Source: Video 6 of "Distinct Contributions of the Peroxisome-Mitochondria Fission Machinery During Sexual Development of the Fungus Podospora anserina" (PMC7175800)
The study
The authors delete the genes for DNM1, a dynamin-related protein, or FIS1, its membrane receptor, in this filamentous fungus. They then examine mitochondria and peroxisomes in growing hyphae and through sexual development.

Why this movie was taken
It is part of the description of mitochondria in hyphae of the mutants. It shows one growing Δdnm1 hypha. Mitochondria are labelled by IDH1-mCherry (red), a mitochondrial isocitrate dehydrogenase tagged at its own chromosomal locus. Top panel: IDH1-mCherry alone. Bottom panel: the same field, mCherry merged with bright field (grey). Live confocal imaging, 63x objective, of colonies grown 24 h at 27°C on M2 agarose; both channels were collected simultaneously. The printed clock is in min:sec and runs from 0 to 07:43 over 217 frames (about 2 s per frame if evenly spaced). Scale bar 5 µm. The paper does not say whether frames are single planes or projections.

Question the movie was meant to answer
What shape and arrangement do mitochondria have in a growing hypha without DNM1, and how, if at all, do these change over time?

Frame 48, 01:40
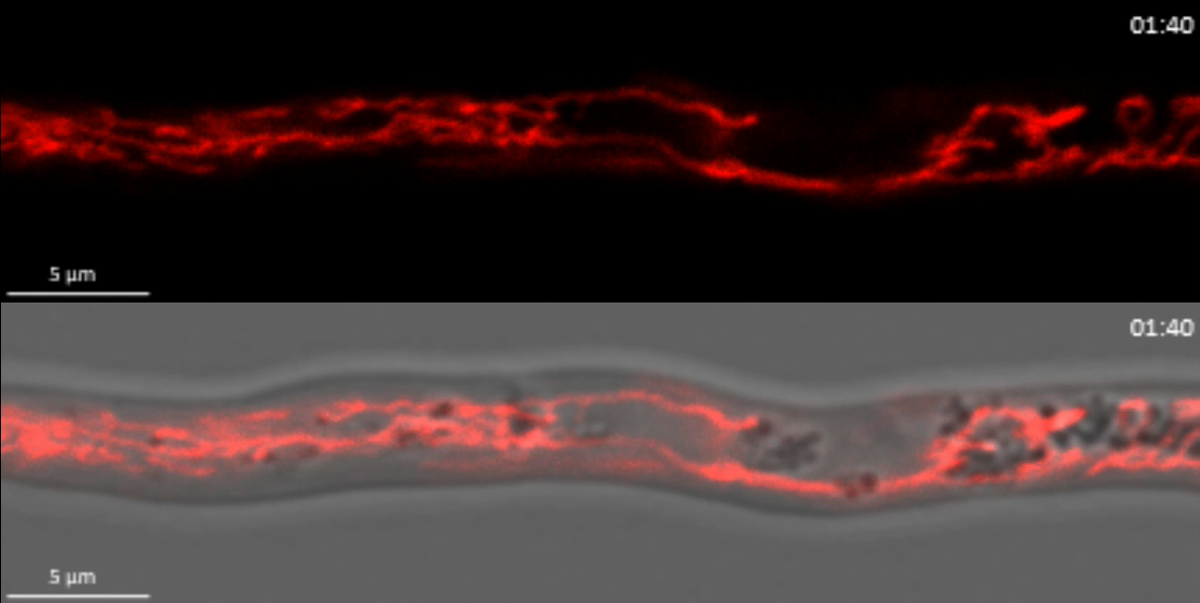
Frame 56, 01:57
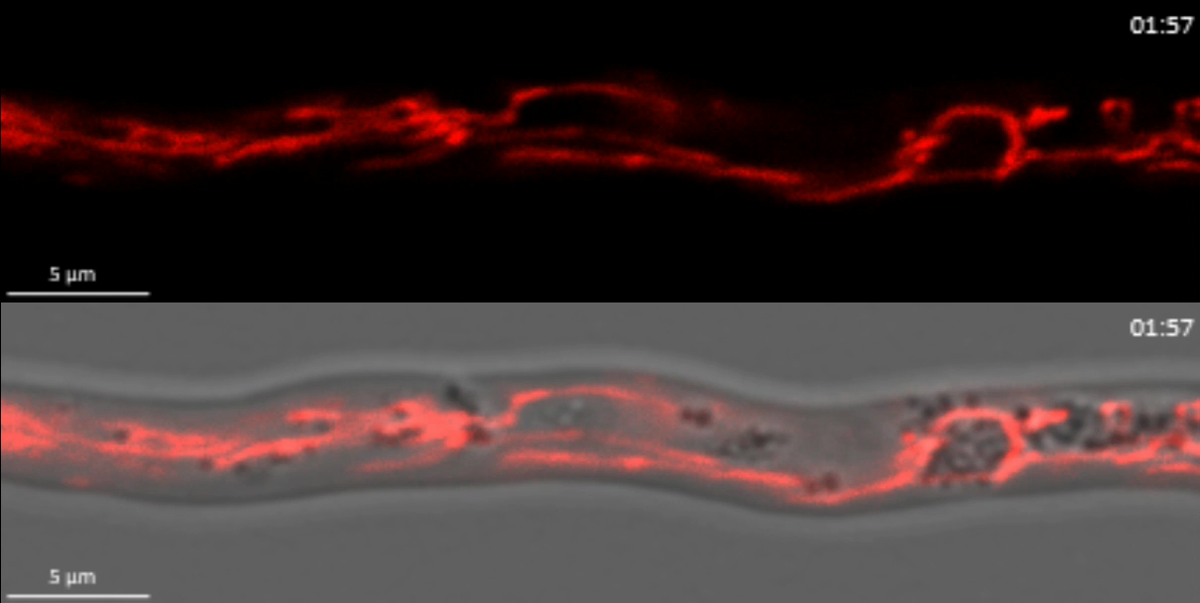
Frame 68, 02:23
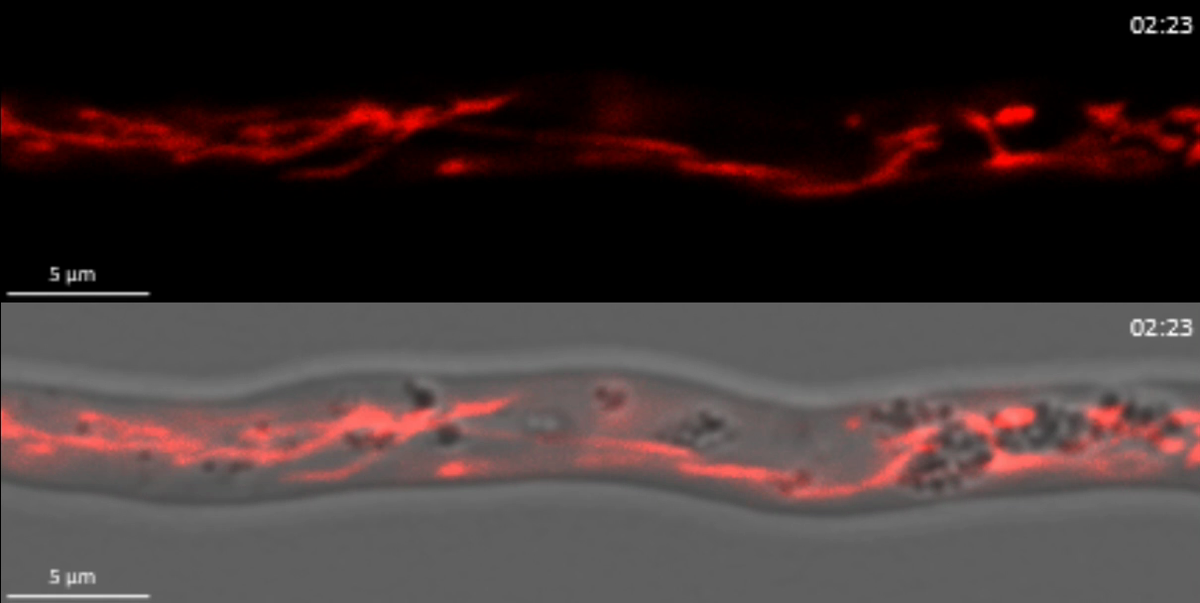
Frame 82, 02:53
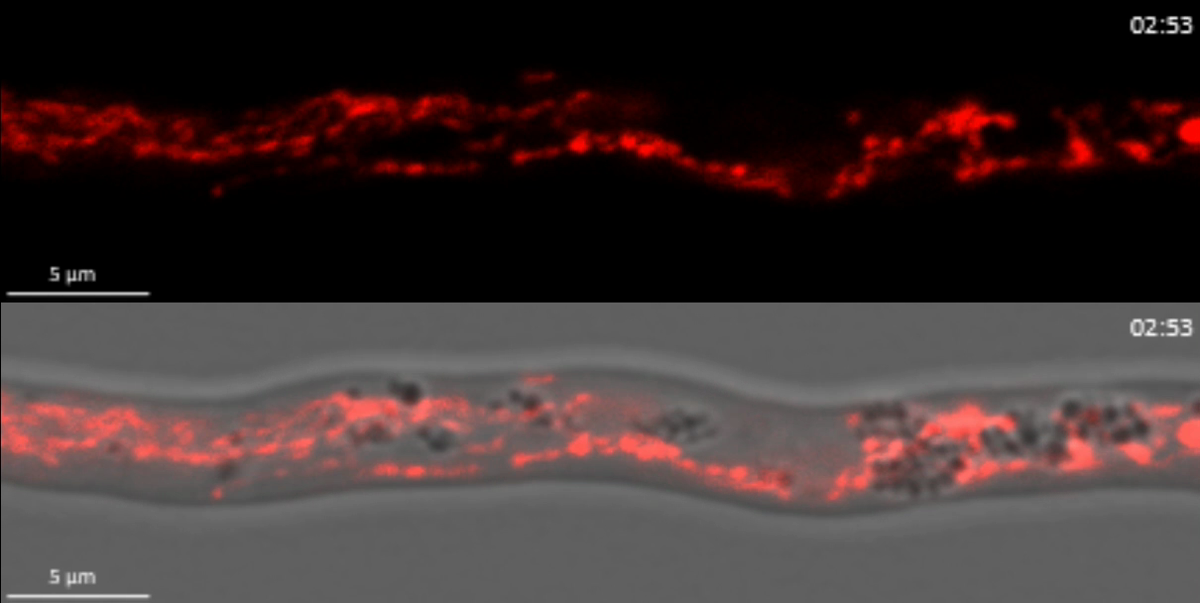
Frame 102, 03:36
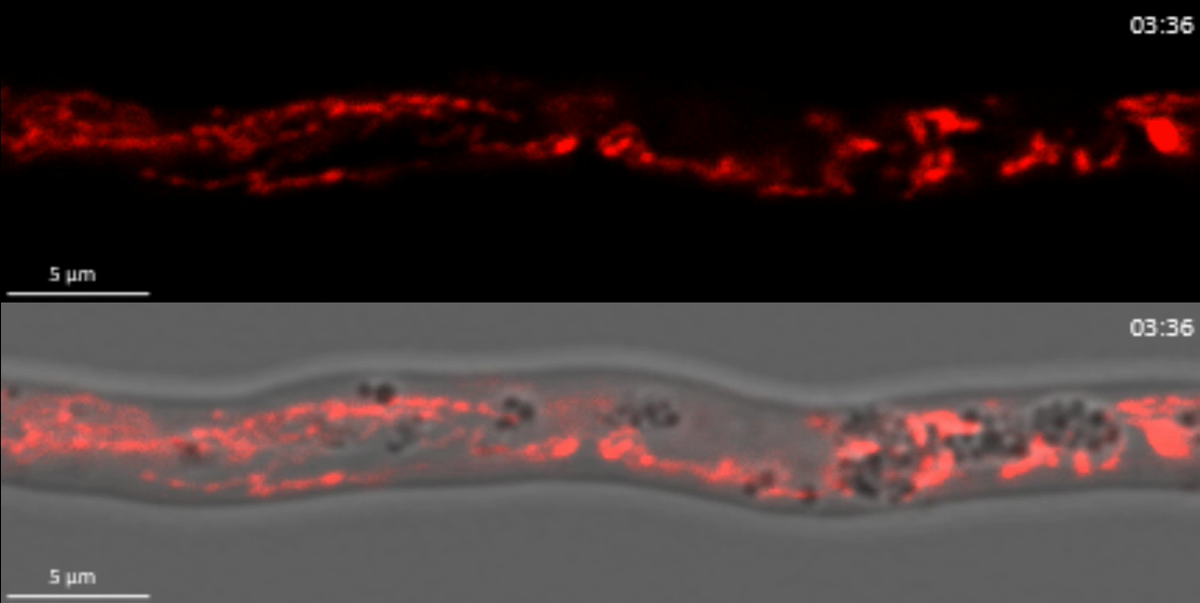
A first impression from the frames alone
Beading escalates from a local flicker to global pulses to a lasting state, with less complete recovery each time. Seen: one stretch of strand beads at 02:02 and again at 02:08-02:13. Beading then spreads along the hypha at about 02:30-02:34, 02:47-02:53 and 03:02, and persists from about 03:10. The global episodes come closer together and the later smooth phases are only partial. Inference: this looks like an excitable or threshold process, or a stressor building up until relaxation can no longer keep pace. Onset after two minutes of imaging fits cumulative photodamage, but a physiological oscillation is not excluded.

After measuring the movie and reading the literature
Mitochondria bead in pulses, then stay beaded
In the one fungal hypha filmed without the fission protein DNM1, tubular mitochondria turned into strings of beads and smoothed out again within seconds in four bouts, then stayed beaded for over a minute before slowly fading; the cause was not tested, but it resembles known reversible mitochondrial pearling under stress.

What decides the cause could not be tested: these files hold no second Δdnm1 mitochondrial movie, no light-dose series and no calcium, ROS or potential readout. What follows is one hypha.

In 1 of 1 Δdnm1 movies, mitochondria stayed smooth for almost two minutes, then beaded and smoothed out in four bouts, then stayed beaded. A bead score flat through frame 56 rises to +8 SD at 02:13, +15 at 02:32-02:34, up to +17 at 02:47-02:53 and +14 at 03:02, and stays high from about 03:13. Intensity variation along the straightened strand peaks at the same times, and separate round beads are visible. Beading widens from at most 3 of 12 bins to 5-7, then mostly 5-9, but never includes the tip-side bin.

The escalation story is weaker. The 02:02 event is chiefly a kink. Whole-field recovery is nearly complete at frame 88; only the strand recovers less, and one bin stayed high through three troughs. Intervals of 20, 17 and 12 s are too few for a trend. The lasting state fades to a score of about 0.12. Signal was conserved across the 02:47-02:53 pulse, but strand signal dropped by about a quarter as the sustained phase began, and small focus changes near onset are possible.

No other movie repeats it, 0 of 5; only two are comparable. Wild type shows no pulses, and Δfis1 shows one abrupt coiling with partial beading, no cycles.

My best guess is known reversible pearling in a network that cannot divide, provoked by imaging stress (55%). Laser light causes it in fission-depleted fibroblasts. Peroxide makes rare constrictions widespread and reversible in Aspergillus ΔdnmA hyphae, the nearest known result. Against it, beading waned while imaging continued and Δfis1 did not pulse under a similar cadence. Spontaneous constriction of the CoMIC type, repetitive and enhanced when Drp1 is blocked, remains a serious rival (30%). A tipward surge of cytoplasm at frames 54-56 just precedes the first kink. Excitable or threshold behaviour is neither shown nor excluded.

The source paper describes beads-on-a-string mitochondria in Δfis1, calls Δdnm1 similar, and describes reverting chains for peroxisomes; I found no mitochondrial pulses in the passages and figures opened. Supplementary Figure 5 was not opened. What is left as new is the order of events in one hypha. Its use is mainly a caution that constrictions in such mutants may partly reflect imaging.

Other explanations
1. Spontaneous pearling or CoMIC (calcium-linked) without imaging stress: about 30%. For: repetitive, reversible, enhanced by dominant-negative Drp1; rare spontaneous constrictions in untreated ΔdnmA hyphae. Against: 2 min of silence first; CoMIC spikes are unsynchronised between mitochondria; no calcium readout.
2. Mechanical trigger: about 10%. For: granules surged tipward at frames 54-56 (median -7 to -11 px/frame against about -2) just before the first kink. Against: flow does not track later changes in 3 of 4 windows (rank r -0.12 to 0.15); the fourth gives 0.33 (p=0.002, uncorrected, autocorrelated), which speaks weakly for it.
3. Drift of different mitochondria through the field: about 4% for the pulses, but plausible for part of the sustained and fading phase. It cannot make beads form and vanish in place in seconds.
4. Focus, scan or display artefact: about 1% for the pulses; may shape the score around frames 58-70.

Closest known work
Nearest: PMC9410301 (passages opened). Same: filamentous fungus, ΔdnmA/ΔfisA, mCherry matrix label, LSM800; spontaneous transient constrictions, widespread and reversible after H2O2, calcium-dependent. Differs: added stress, one response; no pulse train in the passages read.
PMC11853634 (passages opened): laser-induced, reversible pearl-necklace mitochondria after fission-factor knockdown. Differs: human fibroblasts, dyes, steady under continuous light.
PMC5472732 (passages opened): repetitive CoMIC, enhanced by dominant-negative Drp1. Differs: neurons, unsynchronised.
PMC13627768 (passages opened): review; calcium entry can drive fission-independent pearling in seconds.
Left as new: only the order of events in one hypha, four transient bouts widening and then a sustained, fading phase.

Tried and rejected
Spliced or repeated frames, saturation and overall bleaching as the cause: rejected. Hyphal width pulses: none matching. Flow as driver of each pulse: not in 3 of 4 windows. Score at 2.5 px kernel: weak, noise-dominated. Movie 5 at 1.5 px kernel: unstable, discarded. A check opened an irrelevant paper by mistake. Withdrawn from my first draft: signal conservation as a general statement, and 'partly supported' for the interpretation.

